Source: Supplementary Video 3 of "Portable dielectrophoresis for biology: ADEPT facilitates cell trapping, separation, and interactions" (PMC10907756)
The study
The authors drive a six-microelectrode chip with signals of adjustable frequency, phase and amplitude to position, separate and bring together cells, including live and dead yeast, Bacillus subtilis, and bacteria with human immune cells.

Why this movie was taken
It belongs to the cell-cell interaction experiments. A granulocyte (HL-60 cells differentiated with DMSO) and plasma-opsonised E. coli RGB-S, a fluorescent stress-reporter strain, are handled on the chip. In the matching figure, only the granulocyte is trapped at first. The file opens in brightfield and ends in fluorescence; fluorescence comes from the bacterium, and the channel is not stated. Dark shapes in brightfield are the electrodes, outlined by dashed lines in fluorescence; a dashed circle marks the granulocyte. Printed labels give each electrode's phase, 9 Vpp, 200 kHz and, at the start, 32x playback. The clock, read as h:min:s, runs from 00:00:00 to 01:50:33. No scale bar is visible in the frames seen; the zone between electrode tips is 100 µm across.

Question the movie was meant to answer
When a granulocyte and a bacterium are held at the same place by DEP, do they interact, how, and over what time, and what does the bacterial fluorescence do?

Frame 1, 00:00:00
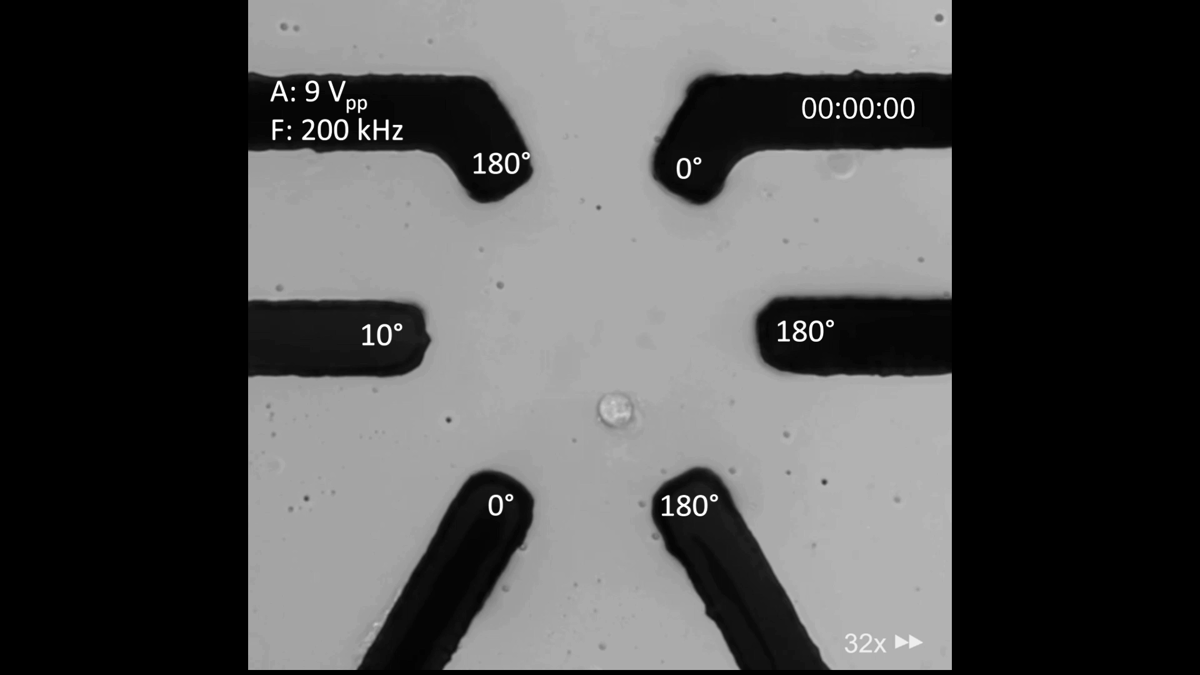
The system pairs an innate immune cell with its prey. DMSO pushes HL-60 cells toward a neutrophil-like state, able to crawl, engulf microbes and attack them with oxidants and granule enzymes. Plasma coats *E. coli* with opsonins, typically IgG and complement fragments, which granulocytes bind through Fc and complement receptors. Binding normally drives actin to wrap membrane around the bacterium and seal it in a phagosome. The RGB-S strain couples stress-response promoters to fluorescent proteins (in published work, the RpoS, SOS and RpoH responses), so its signal could report bacterial stress, though the channel here is unstated.

The electric field polarises each cell and pushes it along field gradients, so the experiment can impose an encounter and ask whether contact becomes capture, and how the bacterium responds.

For now the granulocyte is alone. It is round, roughly 11 µm across judged against the 100 µm zone, with a granular interior and no clear leading edge or pseudopod, so it looks unpolarised. It sits in the open gap near the lower electrode pair and touches no metal, consistent with negative DEP holding it in a weak-field region, though one frame cannot prove trapping. No bacterium is identifiable on it; the scattered specks could be bacteria or debris.

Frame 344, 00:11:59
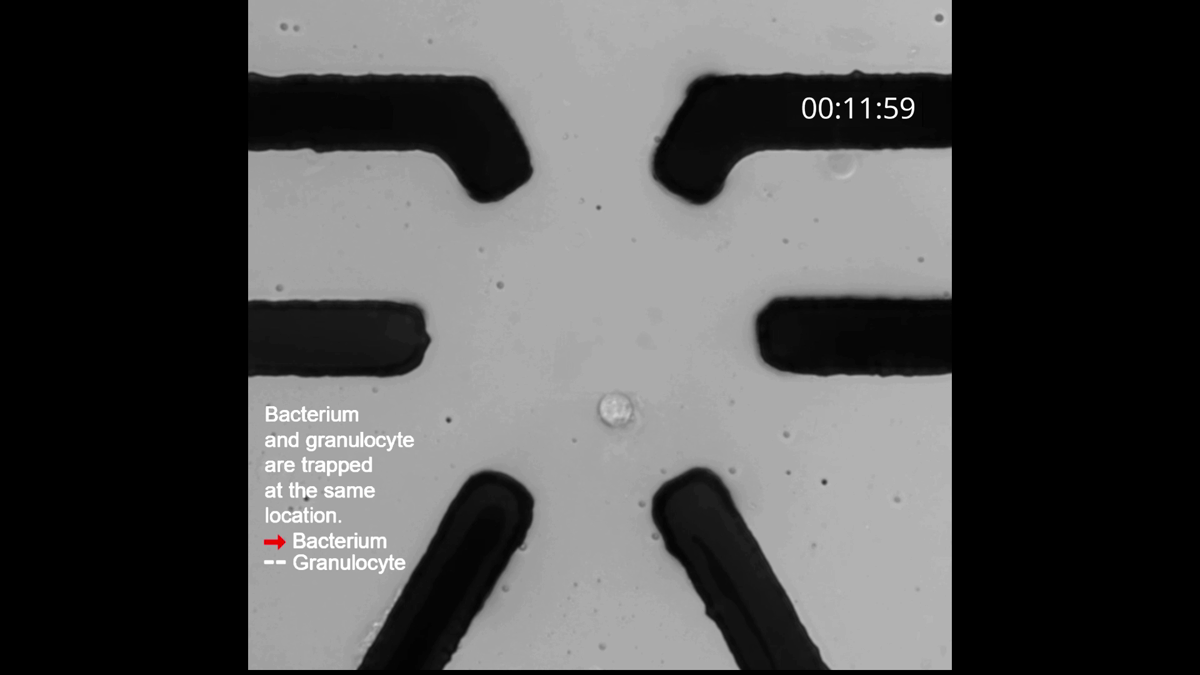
The granulocyte stays round and unpolarised in the gap above the lower electrode pair, with no pseudopod, phagocytic cup or net migration. That fits a stable negative-DEP trap, but most nearby specks are just as still, so settling or adhesion to the surface could also hold it.

The new caption says a bacterium now shares its location, yet no bacterium can be distinguished on the granular cell in brightfield. Arrival, contact and uptake are therefore not shown. If the two are close, opsonin–receptor binding could begin at the membrane before any visible change in shape. The loss of the printed phases does not show that the field was switched off.

One correction on timing: readings such as 00:03:86 cannot be h:min:s. The clock appears to run as min:s:hundredths, making this interval about 12 s of clock time, or roughly 6 min if 32x applies throughout. That leaves the biological pace unsettled.

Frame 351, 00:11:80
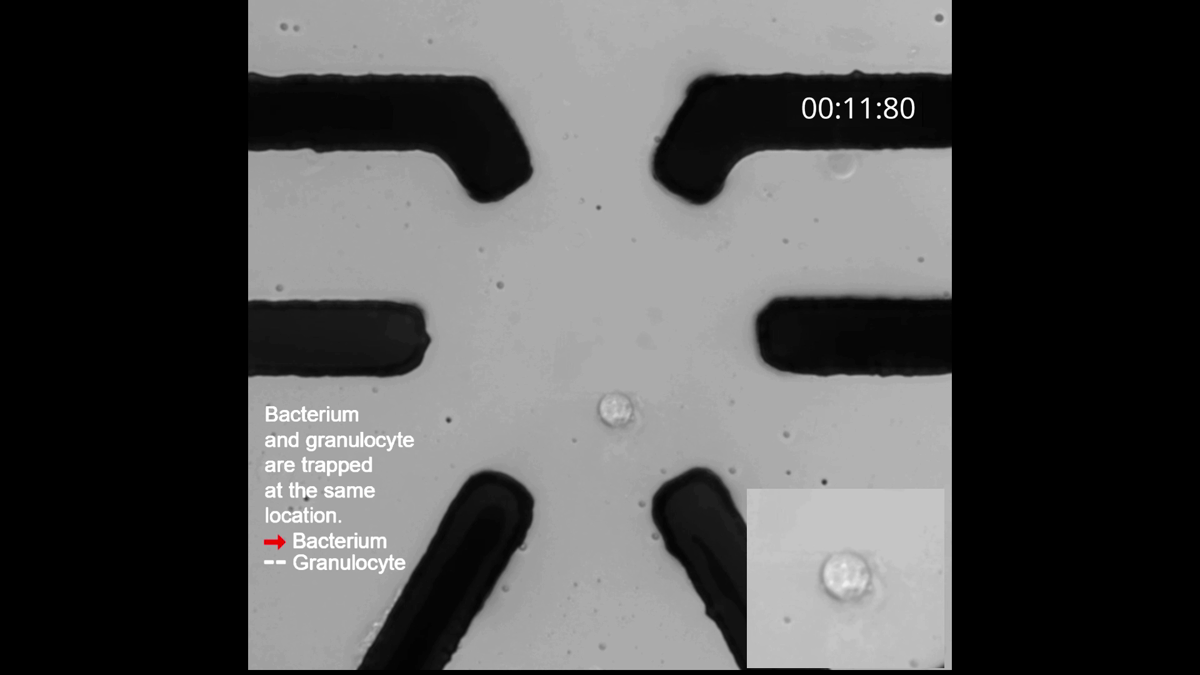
The granulocyte does not visibly change over this step, which spans only about a fifth of a second of clock time. It stays round and in place, and the surrounding specks have not moved either. That is too short to judge a phagocytic response: in neutrophils, cup formation and sealing around an opsonised particle usually take from tens of seconds to minutes.

The magnified inset gives a better view of the cell. Its interior is coarsely granular, as expected from the lobed nucleus and granules of a neutrophil-like cell, though brightfield cannot separate the two. The outline is smooth except for a small irregularity on the lower flank facing the nearer electrode of the lower pair, with a faint arc beyond it. This could be a bacterium at the membrane, a small bleb or ruffle, or only refraction at the cell edge. The arc was already there in the previous frame, so neither feature shows that a bacterium has just arrived. Contact remains possible but unproven; bacterial fluorescence would be the better test.

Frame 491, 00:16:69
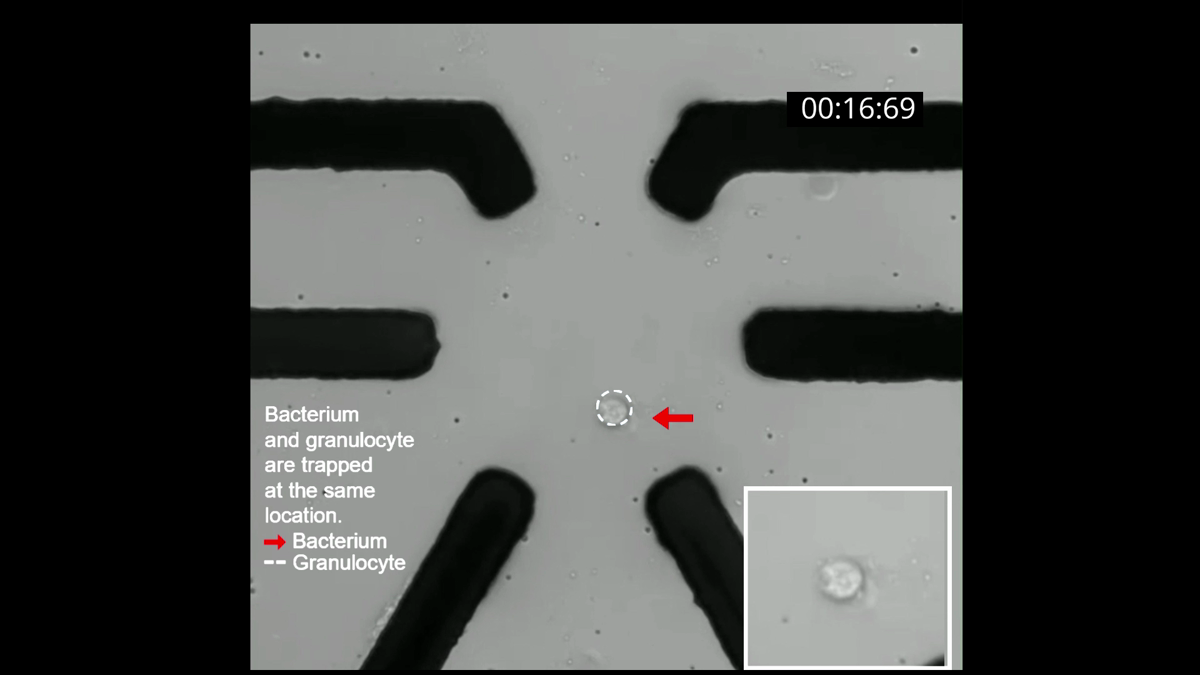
The granulocyte is still held at the same site between the lower electrodes, now with its opsonised prey reported beside it, but nothing shows capture. The arrow puts the bacterium at or just off the flank where a faint arc and irregular edge were already visible. That favours a bacterium over a bleb, although no rod can be resolved. At that distance, receptors could be binding opsonins on *E. coli*, but the granulocyte stays roughly round, with no clear cup or pseudopod closing around it.

The outline looks unchanged, while the granular interior keeps rearranging slowly, at about the same rate as in the opening view. The view is therefore not held still, and the cell contents are mobile although the surface is quiet. In the last view the interior is coarser and the lower rim darker, but focus and magnification change at the same moment, sharpening specks across the field, so this need not be activation.

The clock seems to follow video playback, so real elapsed time is unknown.

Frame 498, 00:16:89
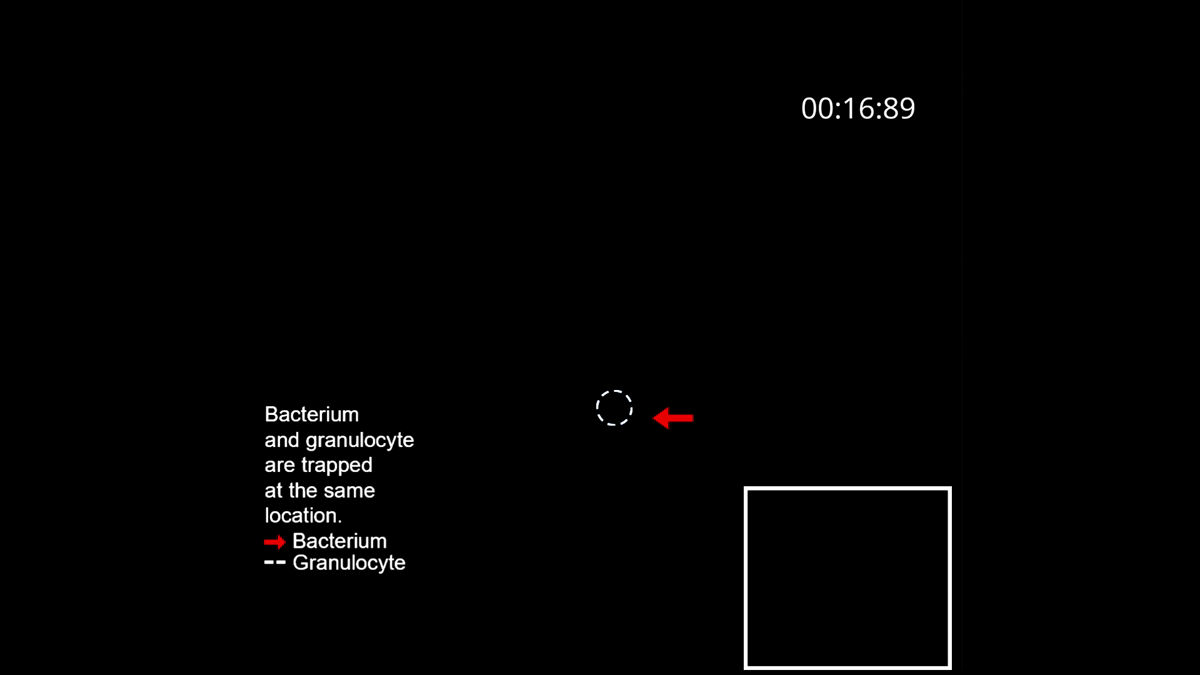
Neither cell gives a readable signal here. The brightfield image has gone completely dark within about a fifth of a second of clock time, far too fast for a biological change, so this is probably the switch toward fluorescence. The circle and arrow are drawn annotations and do not show that the granulocyte or bacterium is still in place.

The darkness should not be read as a silent *E. coli* reporter or as a killed bacterium. This may be a blank transition, and even in a true fluorescence view, faint or out-of-focus protein could be missed. What the next signal can settle is location: fluorescence beside the granulocyte would support the arrow's claim that the bacterium lies at its flank, though overlap alone would not separate surface binding from uptake. Its brightness would be harder to interpret, because stable fluorescent protein made before the encounter could glow without any new stress response.

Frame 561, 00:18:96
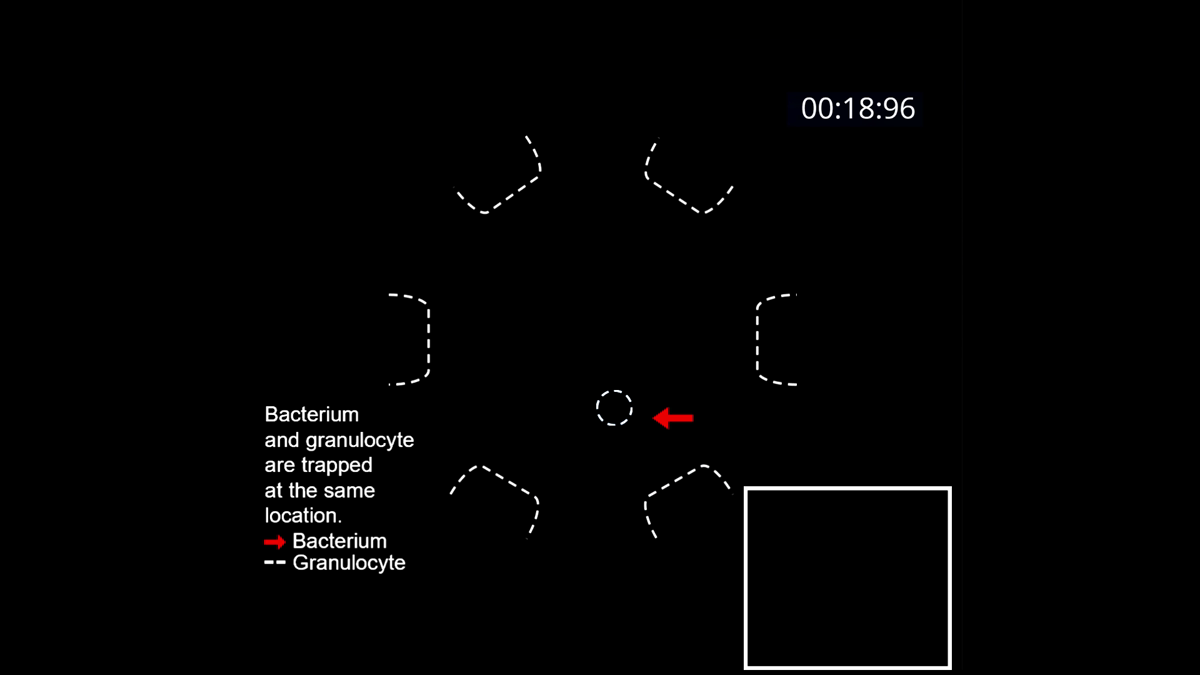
Neither cell reports anything yet, because this is still a blank and not a measurement. Outside the drawn outlines the field is completely black, with no background at all at the granulocyte's flank, between the electrodes or in the magnified view. A working fluorescence view normally carries some glow from medium, metal or detector even when the cells are dim, so the drawn electrode outlines probably stand on an empty picture.

The darkness therefore says nothing about the *E. coli*: it cannot show that the bacterium holds too little fluorescent protein, lies out of focus, has left, or has been killed or quenched in a phagosome. It cannot show stress induction or its absence either. In published work the RGB-S reporter took about 15 minutes to several hours to respond, depending on the stressor (PMC10442448), and real elapsed time here is unknown. Contact and uptake remain untested.

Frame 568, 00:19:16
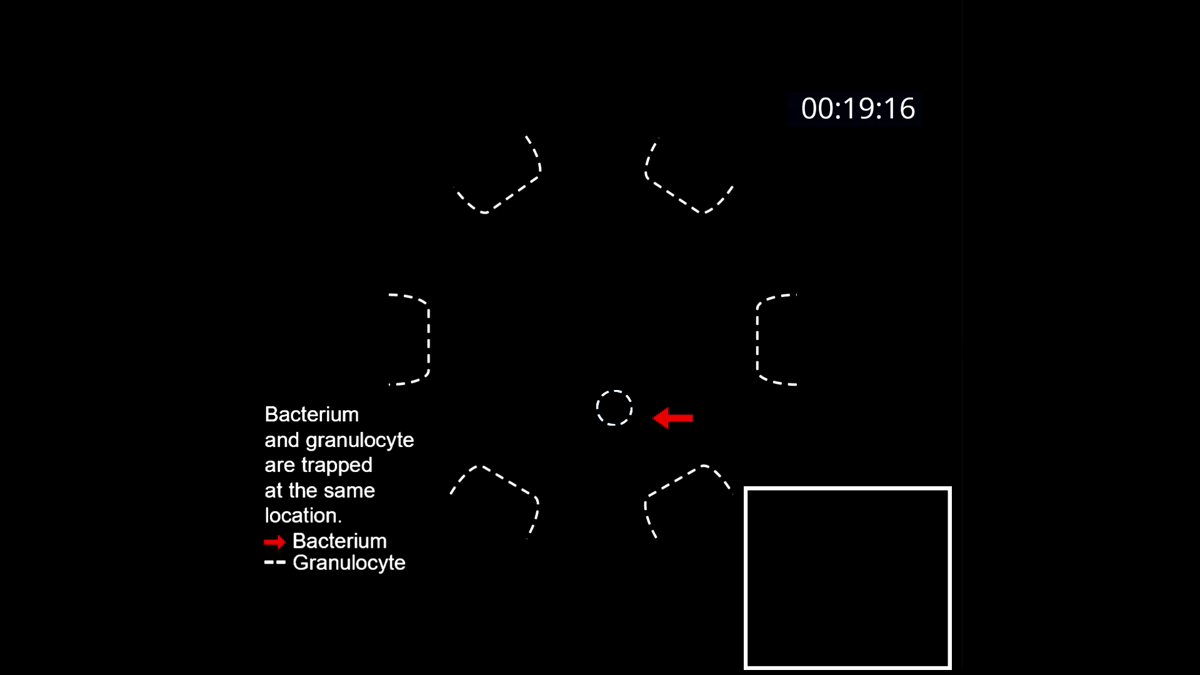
Neither the granulocyte nor the *E. coli* is being recorded over this step. The picture is still completely black at the granulocyte's marked edge, in the magnified view and elsewhere between the electrodes, and only the clock advances, by about a fifth of a second.

This second dark view continues the same blank and adds nothing about the encounter. It does not favour a bacterium with too little fluorescent protein over one that is bright but unrecorded. The granulocyte could be binding or engulfing its prey unseen, since it carries no label of its own here. Binding, uptake and bacterial stress therefore all remain open until a real fluorescence view appears.

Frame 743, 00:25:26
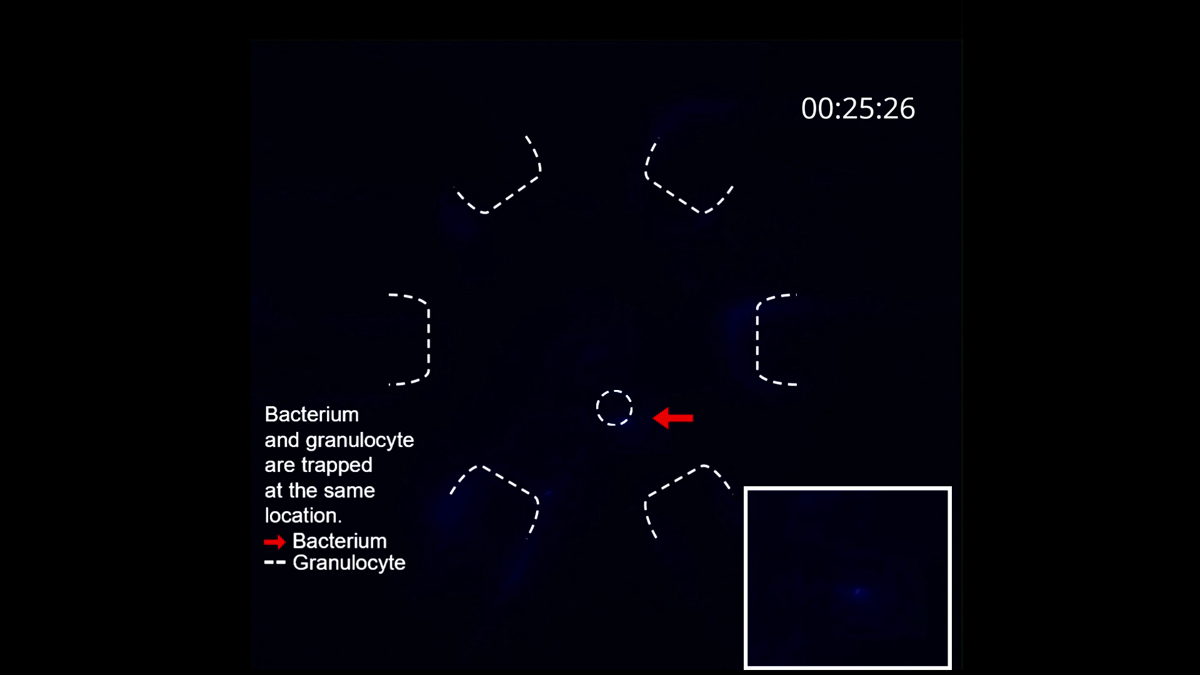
The *E. coli* now gives a faint point of fluorescence at the granulocyte's lower flank, where the arrow and the earlier irregular edge placed it. This supports close apposition, though it cannot separate a bacterium bound through its opsonins from one merely held alongside, or one under a forming cup. The granulocyte itself is unseen.

The spot appears together with a weak glow across the whole field, so the bacterium did not switch on a promoter at that moment; the preceding darkness was a blank transition. The signal probably comes from reporter protein already made, and a single channel cannot show what induced it.

Over the following six seconds of clock time the bacterium keeps its place beside the marked cell, as expected if it is trapped or attached. Its signal does not rise. It looks slightly dimmer at the end, but the change is small, and neither bleaching, focal drift nor phagosomal quenching can be inferred.

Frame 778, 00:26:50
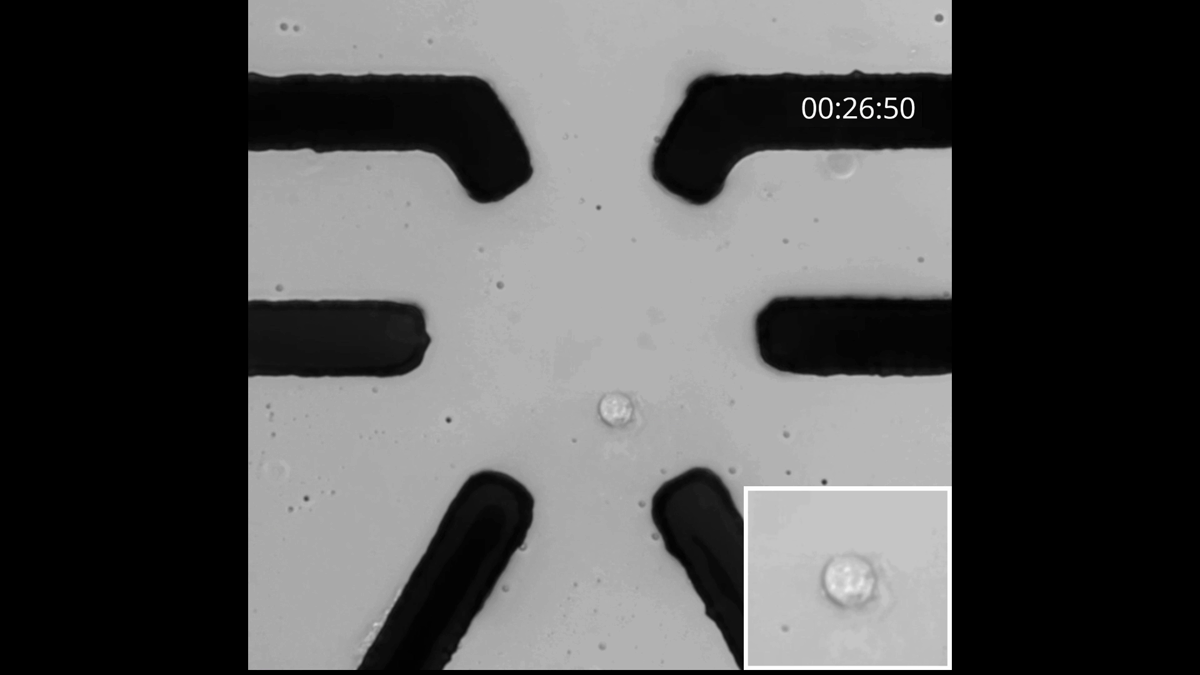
The granulocyte is still where the fluorescent *E. coli* was reported beside it. It remains round and about 11 µm across, with a coarse granular interior and no pseudopod or cup that can be identified. The cell body has not spread or crawled toward its prey.

A faint, thin fringe follows the flank where the bacterial signal lay. It could be a thin membrane fold reaching around the bacterium, as actin-driven cups do in other neutrophils, but a similar arc was visible earlier, and refraction or the bacterium itself could produce it. No rod can be resolved, so neither binding nor uptake is established.

The bacterial signal vanished along with the whole-field glow, before brightfield returned, so this is a change of view and not evidence of quenching or killing. The granule pattern inside the cell carries on closely from the last matching brightfield view before the blank, so this is new footage filmed soon afterwards and not a repeat. That supports continuous holding of the cell, although the fluorescence between them may not have been taken in that gap.

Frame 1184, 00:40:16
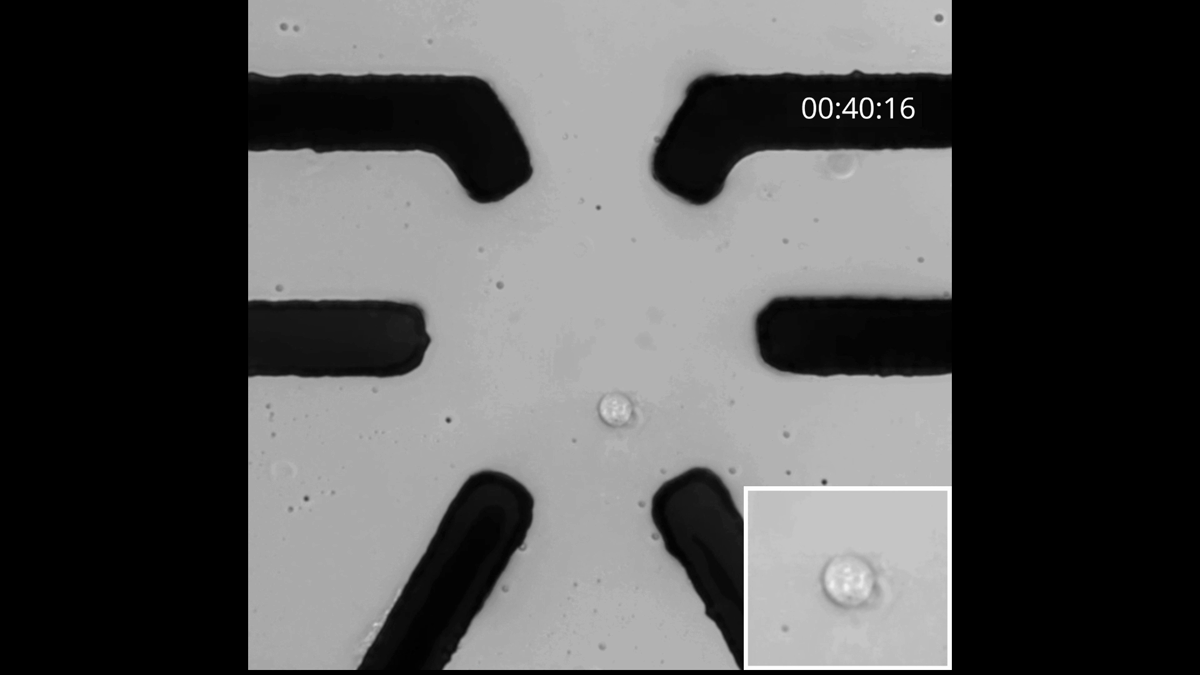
The granulocyte holds its position throughout, and its cell body stays round, with no spreading, crawling or recognisable phagocytic cup. Its contents do move: bright granules or nuclear lobes gradually shift and regroup while the surrounding specks stay put, as expected in a living neutrophil's mobile cytoplasm or a slowly turning cell. At the flank where the *E. coli* was reported, the thin fringe alters in extent and contrast and ends looking tighter against a darker rim, but it does not advance steadily around a target.

A fluctuating edge like this could be an actin-driven ruffle probing at the contact site, since neutrophils often extend and withdraw thin membrane folds. It could equally be a loosely held bacterium jiggling, or a slight focus change, and the variation is close to the limit of what can be seen. No rod is resolved, so neither binding nor engulfment is shown.

A pale, out-of-focus particle away from the cell drifts slightly, so this view is not simply frozen. Roughly 14 s of clock time pass, or about 7 min if 32x still applies. On that longer scale, the absence of a clear cup would suggest slow or no uptake.

